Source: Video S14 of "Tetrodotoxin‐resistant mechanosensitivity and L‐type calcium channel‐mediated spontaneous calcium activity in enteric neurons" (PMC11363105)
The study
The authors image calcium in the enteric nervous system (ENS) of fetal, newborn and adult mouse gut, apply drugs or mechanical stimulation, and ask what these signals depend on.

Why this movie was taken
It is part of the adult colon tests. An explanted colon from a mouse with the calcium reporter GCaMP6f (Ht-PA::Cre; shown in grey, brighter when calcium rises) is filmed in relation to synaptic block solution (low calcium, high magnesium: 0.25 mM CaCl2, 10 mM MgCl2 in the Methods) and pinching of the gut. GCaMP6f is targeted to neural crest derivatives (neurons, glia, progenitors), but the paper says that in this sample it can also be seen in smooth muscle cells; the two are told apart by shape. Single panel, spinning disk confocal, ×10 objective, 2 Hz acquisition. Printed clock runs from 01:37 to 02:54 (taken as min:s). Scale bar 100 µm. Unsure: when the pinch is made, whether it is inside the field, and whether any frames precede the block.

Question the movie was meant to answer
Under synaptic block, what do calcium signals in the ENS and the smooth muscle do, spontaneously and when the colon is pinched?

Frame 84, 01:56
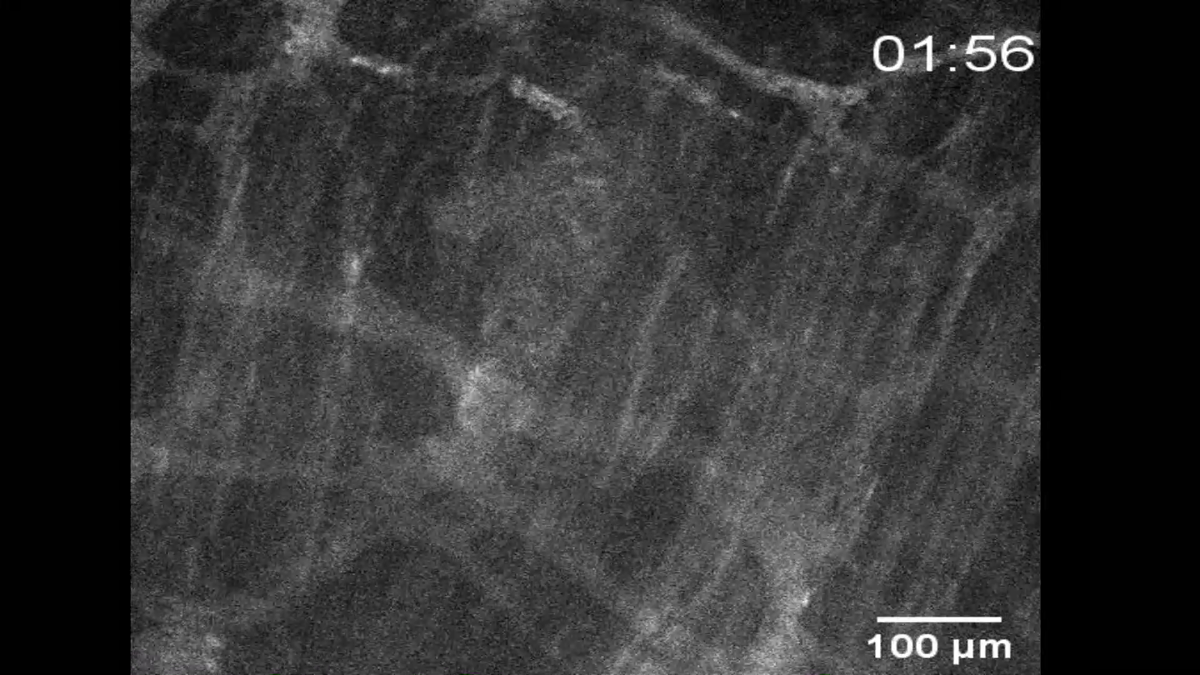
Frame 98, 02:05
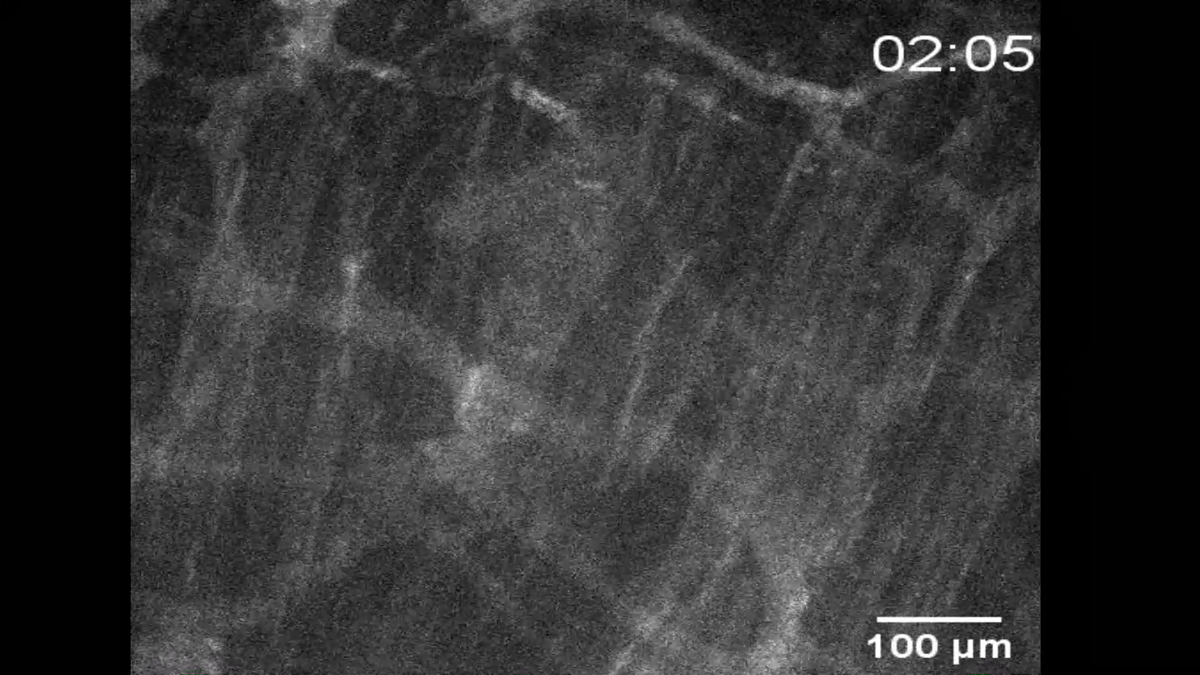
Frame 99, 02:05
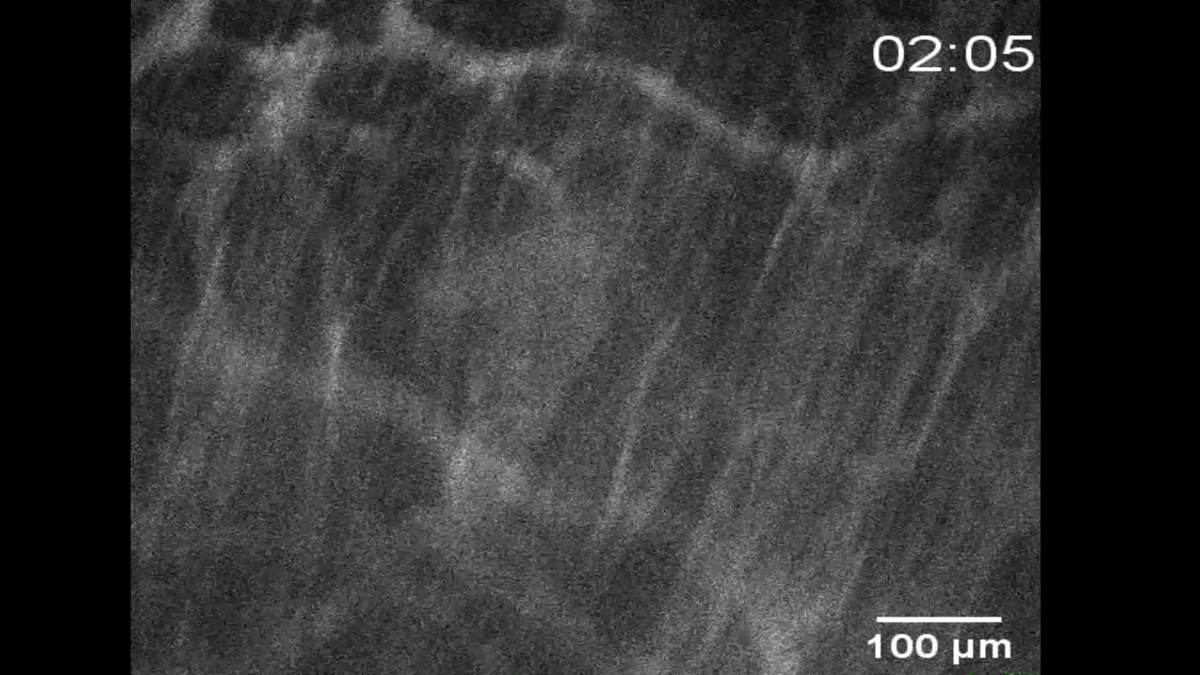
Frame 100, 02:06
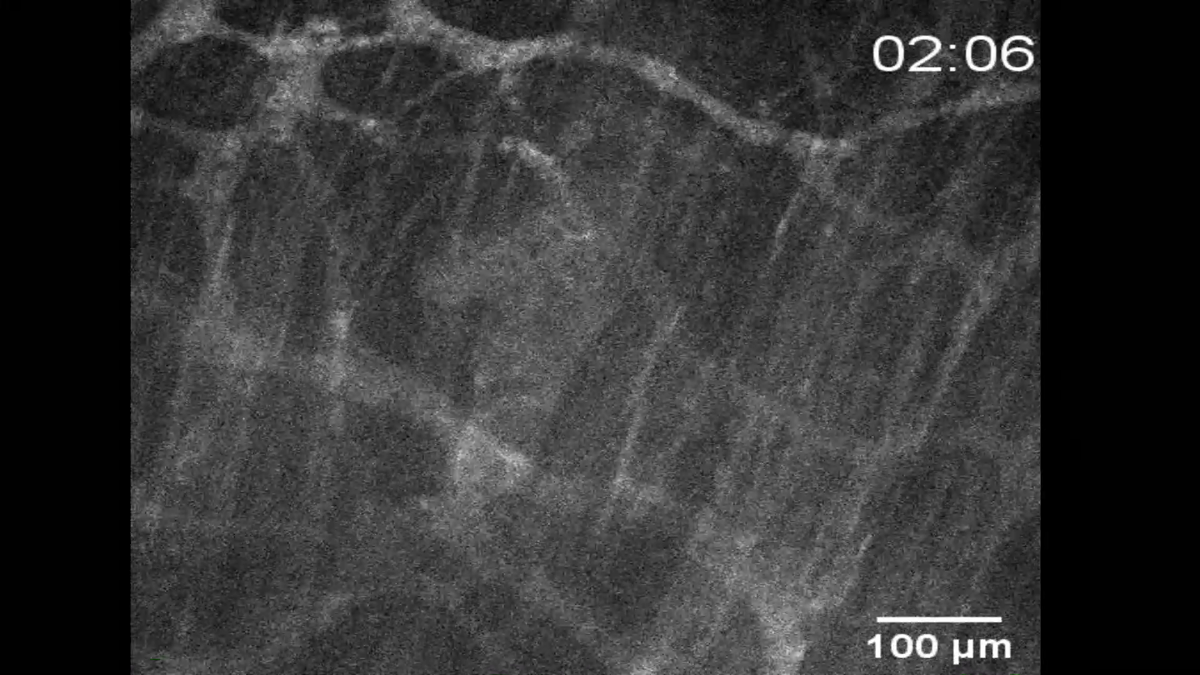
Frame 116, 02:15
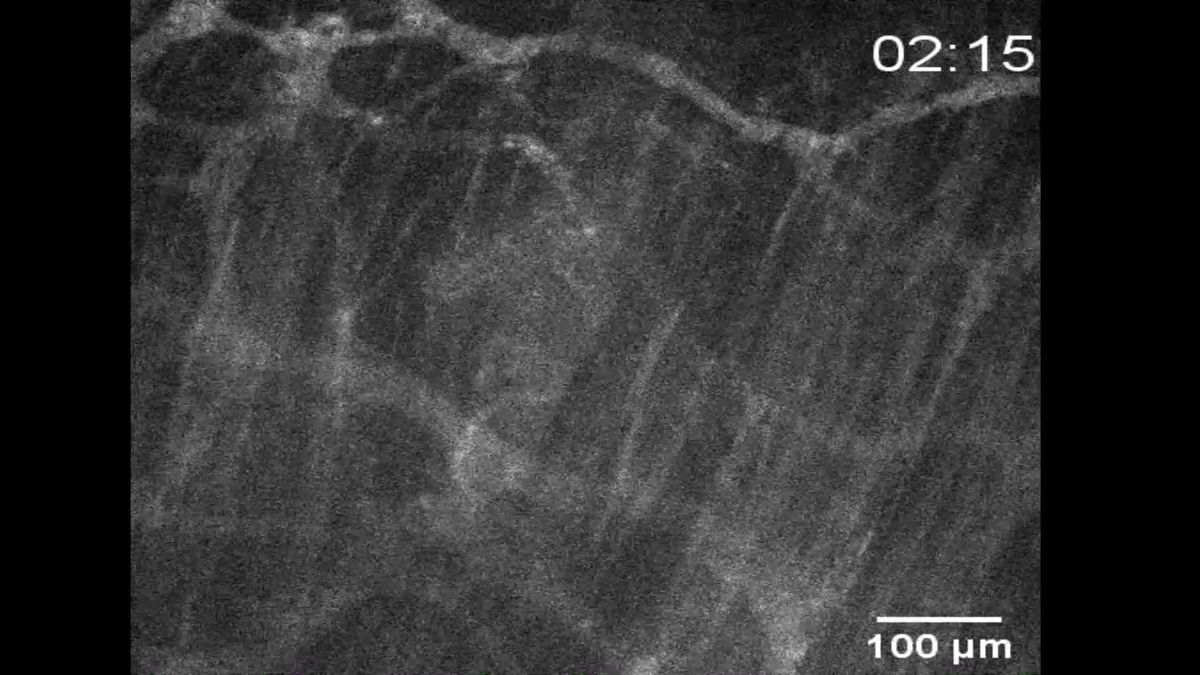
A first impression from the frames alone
A single cell-sized site in the plexus brightens after the wall is displaced, then fades over about five seconds. Seen: after the wall jumps at 02:05, one corner of the middle node is about 40% brighter at 02:06 and back to its earlier level by about 02:11, while the rest of the node stays nearly level. The spot keeps fading after the wall stops moving at about 02:08, with neighbouring strands still sharp, so a pure focus change is a poor explanation. Known: in another study, some mouse colon myenteric neurons fired on deformation and low calcium with high magnesium did not stop them (PMC3388088). Inference: one neuron, glial cell or process may have sensed deformation directly without synapses. The fade is slow for GCaMP6f after one brief burst, so a glial cell, a decaying train of spikes or release from internal stores are also possible. It is a single event.

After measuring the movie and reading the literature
One gut nerve-network cell lights up when jolted
In one film of a mouse colon kept in a solution meant to silence synapses, one cell-sized spot in the gut's nerve network brightened when the wall jolted and faded over about five seconds, although the paper says this solution blocked the response to pinching.

Adult colon in Video S14 was placed in low-calcium, high-magnesium solution to silence synapses, and pinched. The authors write that this blocked the pinch-induced calcium rise in the enteric nervous system. No frame or trace from this movie is plotted in the figures on pinching, and muscle-expressing samples like it were left out of quantitative transient analysis.

What could not be tested comes first. There is one displacement in one block movie, no calcium-independent channel, no cell marker, no before-block control, and no label showing the pinch or that block was complete.

What is seen is one spot, about 25 by 11 um, at the corner of the central node. The wall jumps about 40 um between frames 98 and 100. In registered frames the spot is 36-38% brighter at frames 100-101 and back to its earlier level by about frame 108, with a time constant near 3.5-4 s. Nothing comparable occurs elsewhere or at other times in the scored field.

Focus was the main worry, because the plane did change at the jump. A real plane change brightens and dims many places: 58 of 312 small bins went up and 54 down. During the fade 5 bins changed one way, 3 of them the spot, and none the other; 7 of 7 later control windows showed none. Surrounding texture and position were steady while the spot lost its light. This makes a calcium event likely. Still, a true plane change could brighten a bin by 15%, close to the spot's 18% on that measure.

The first reader's 'single' needs one correction: four weak foci brighten in the same frames, against none in eight later windows. They lie near the same strand, but tests for a continuous process failed, and two of the four are marginal.

Cause and mechanism are inferred. A neuron triggered directly by displacement is the leading reading. A glial cell, a circular muscle cell, incomplete block and compression-induced store release all remain; the authors propose the last for pinching in general. Without block, three of three pinch movies opened show many sites brightening, but motion prevents a fair count.

The precedent is strong: in mouse colon, about 15% of myenteric neurons per ganglion fire on deformation and low calcium with high magnesium does not change this (PMC3388088). All that is new is one apparent calcium example in a movie presented as showing no rise. It is a modest qualification that needs repeating.

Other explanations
1) Focus or settling: a constantly bright cell crossing the plane. Against: 5 bins versus 0 during the fade, compared with 58/54 for a real plane change; flat texture correlation. For: the plane did change at the jump and there is no reference channel. About 8%. 2) Circular smooth-muscle cell: the spot is elongated roughly across the visible longitudinal fibres (angle estimated by eye), and the line of weak foci is within about 10 degrees of circumferential (inference), which counts for it. Against: compact 25 um body at the edge of a node, foci near a plexus strand. About 12%. 3) Glial cell: several-second decay fits and the Cre labels glia; not excluded, about 25-30%. 4) Coincident spontaneous transient: none of similar size at other times, about 5%. 5) Incomplete block or residual transmission: cannot be tested here, about 20-25%. 6) Compression-induced store (ER) release or damage: the authors' own proposal for pinching in general; open. These overlap and do not sum to 1.

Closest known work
Nearest: PMC3388088 (opened, matched passages): mouse ileum and colon myenteric neurons fire on ganglion deformation, unchanged in low Ca/high Mg (0.25 mM Ca, 16 mM Mg); 15% rapidly adapting neurons per colon ganglion. Same: tissue, type of block, a minority responding directly. Differs: voltage dye, calibrated local deformation, identified spikes. Left as new: only a calcium example (n = 1), in a movie presented as showing no rise. PMC4602087 (opened, passages): review, direct responses during synaptic blockade. PMC9991307 (opened): distension raises calcium in more than 85% of mouse colon myenteric neurons; no synaptic block in the abstract. PMC4639702 (opened, passages): long calcium transients in intact mouse colon may be neuronal bursts or glia. PMC11363105 (source, opened): reports abolition.

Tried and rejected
Results against my reading or unusable: a strip along a hand-drawn path through the weak foci gave +2.8% against a null SD of 0.25%, but it is circular; an unbiased best-path search (event 0.038, nulls up to 0.042) and a straight-ray scan (0.0064 against nulls up to 0.0085) did not beat later windows, so a continuous process is not claimed. Two of the four weak foci fail the 5% bin test. Spread of the signal from the spot: not claimed, too noisy. Responder counts in S12 and S13 (88, 94, 56 maxima above 20%) are inflated by residual motion, so neither a 'fold reduction' nor kinetics is compared. Foci near the S14 top edge (such as y191, x185): rejected as motion. A local contraction test was not made beyond shift residuals.

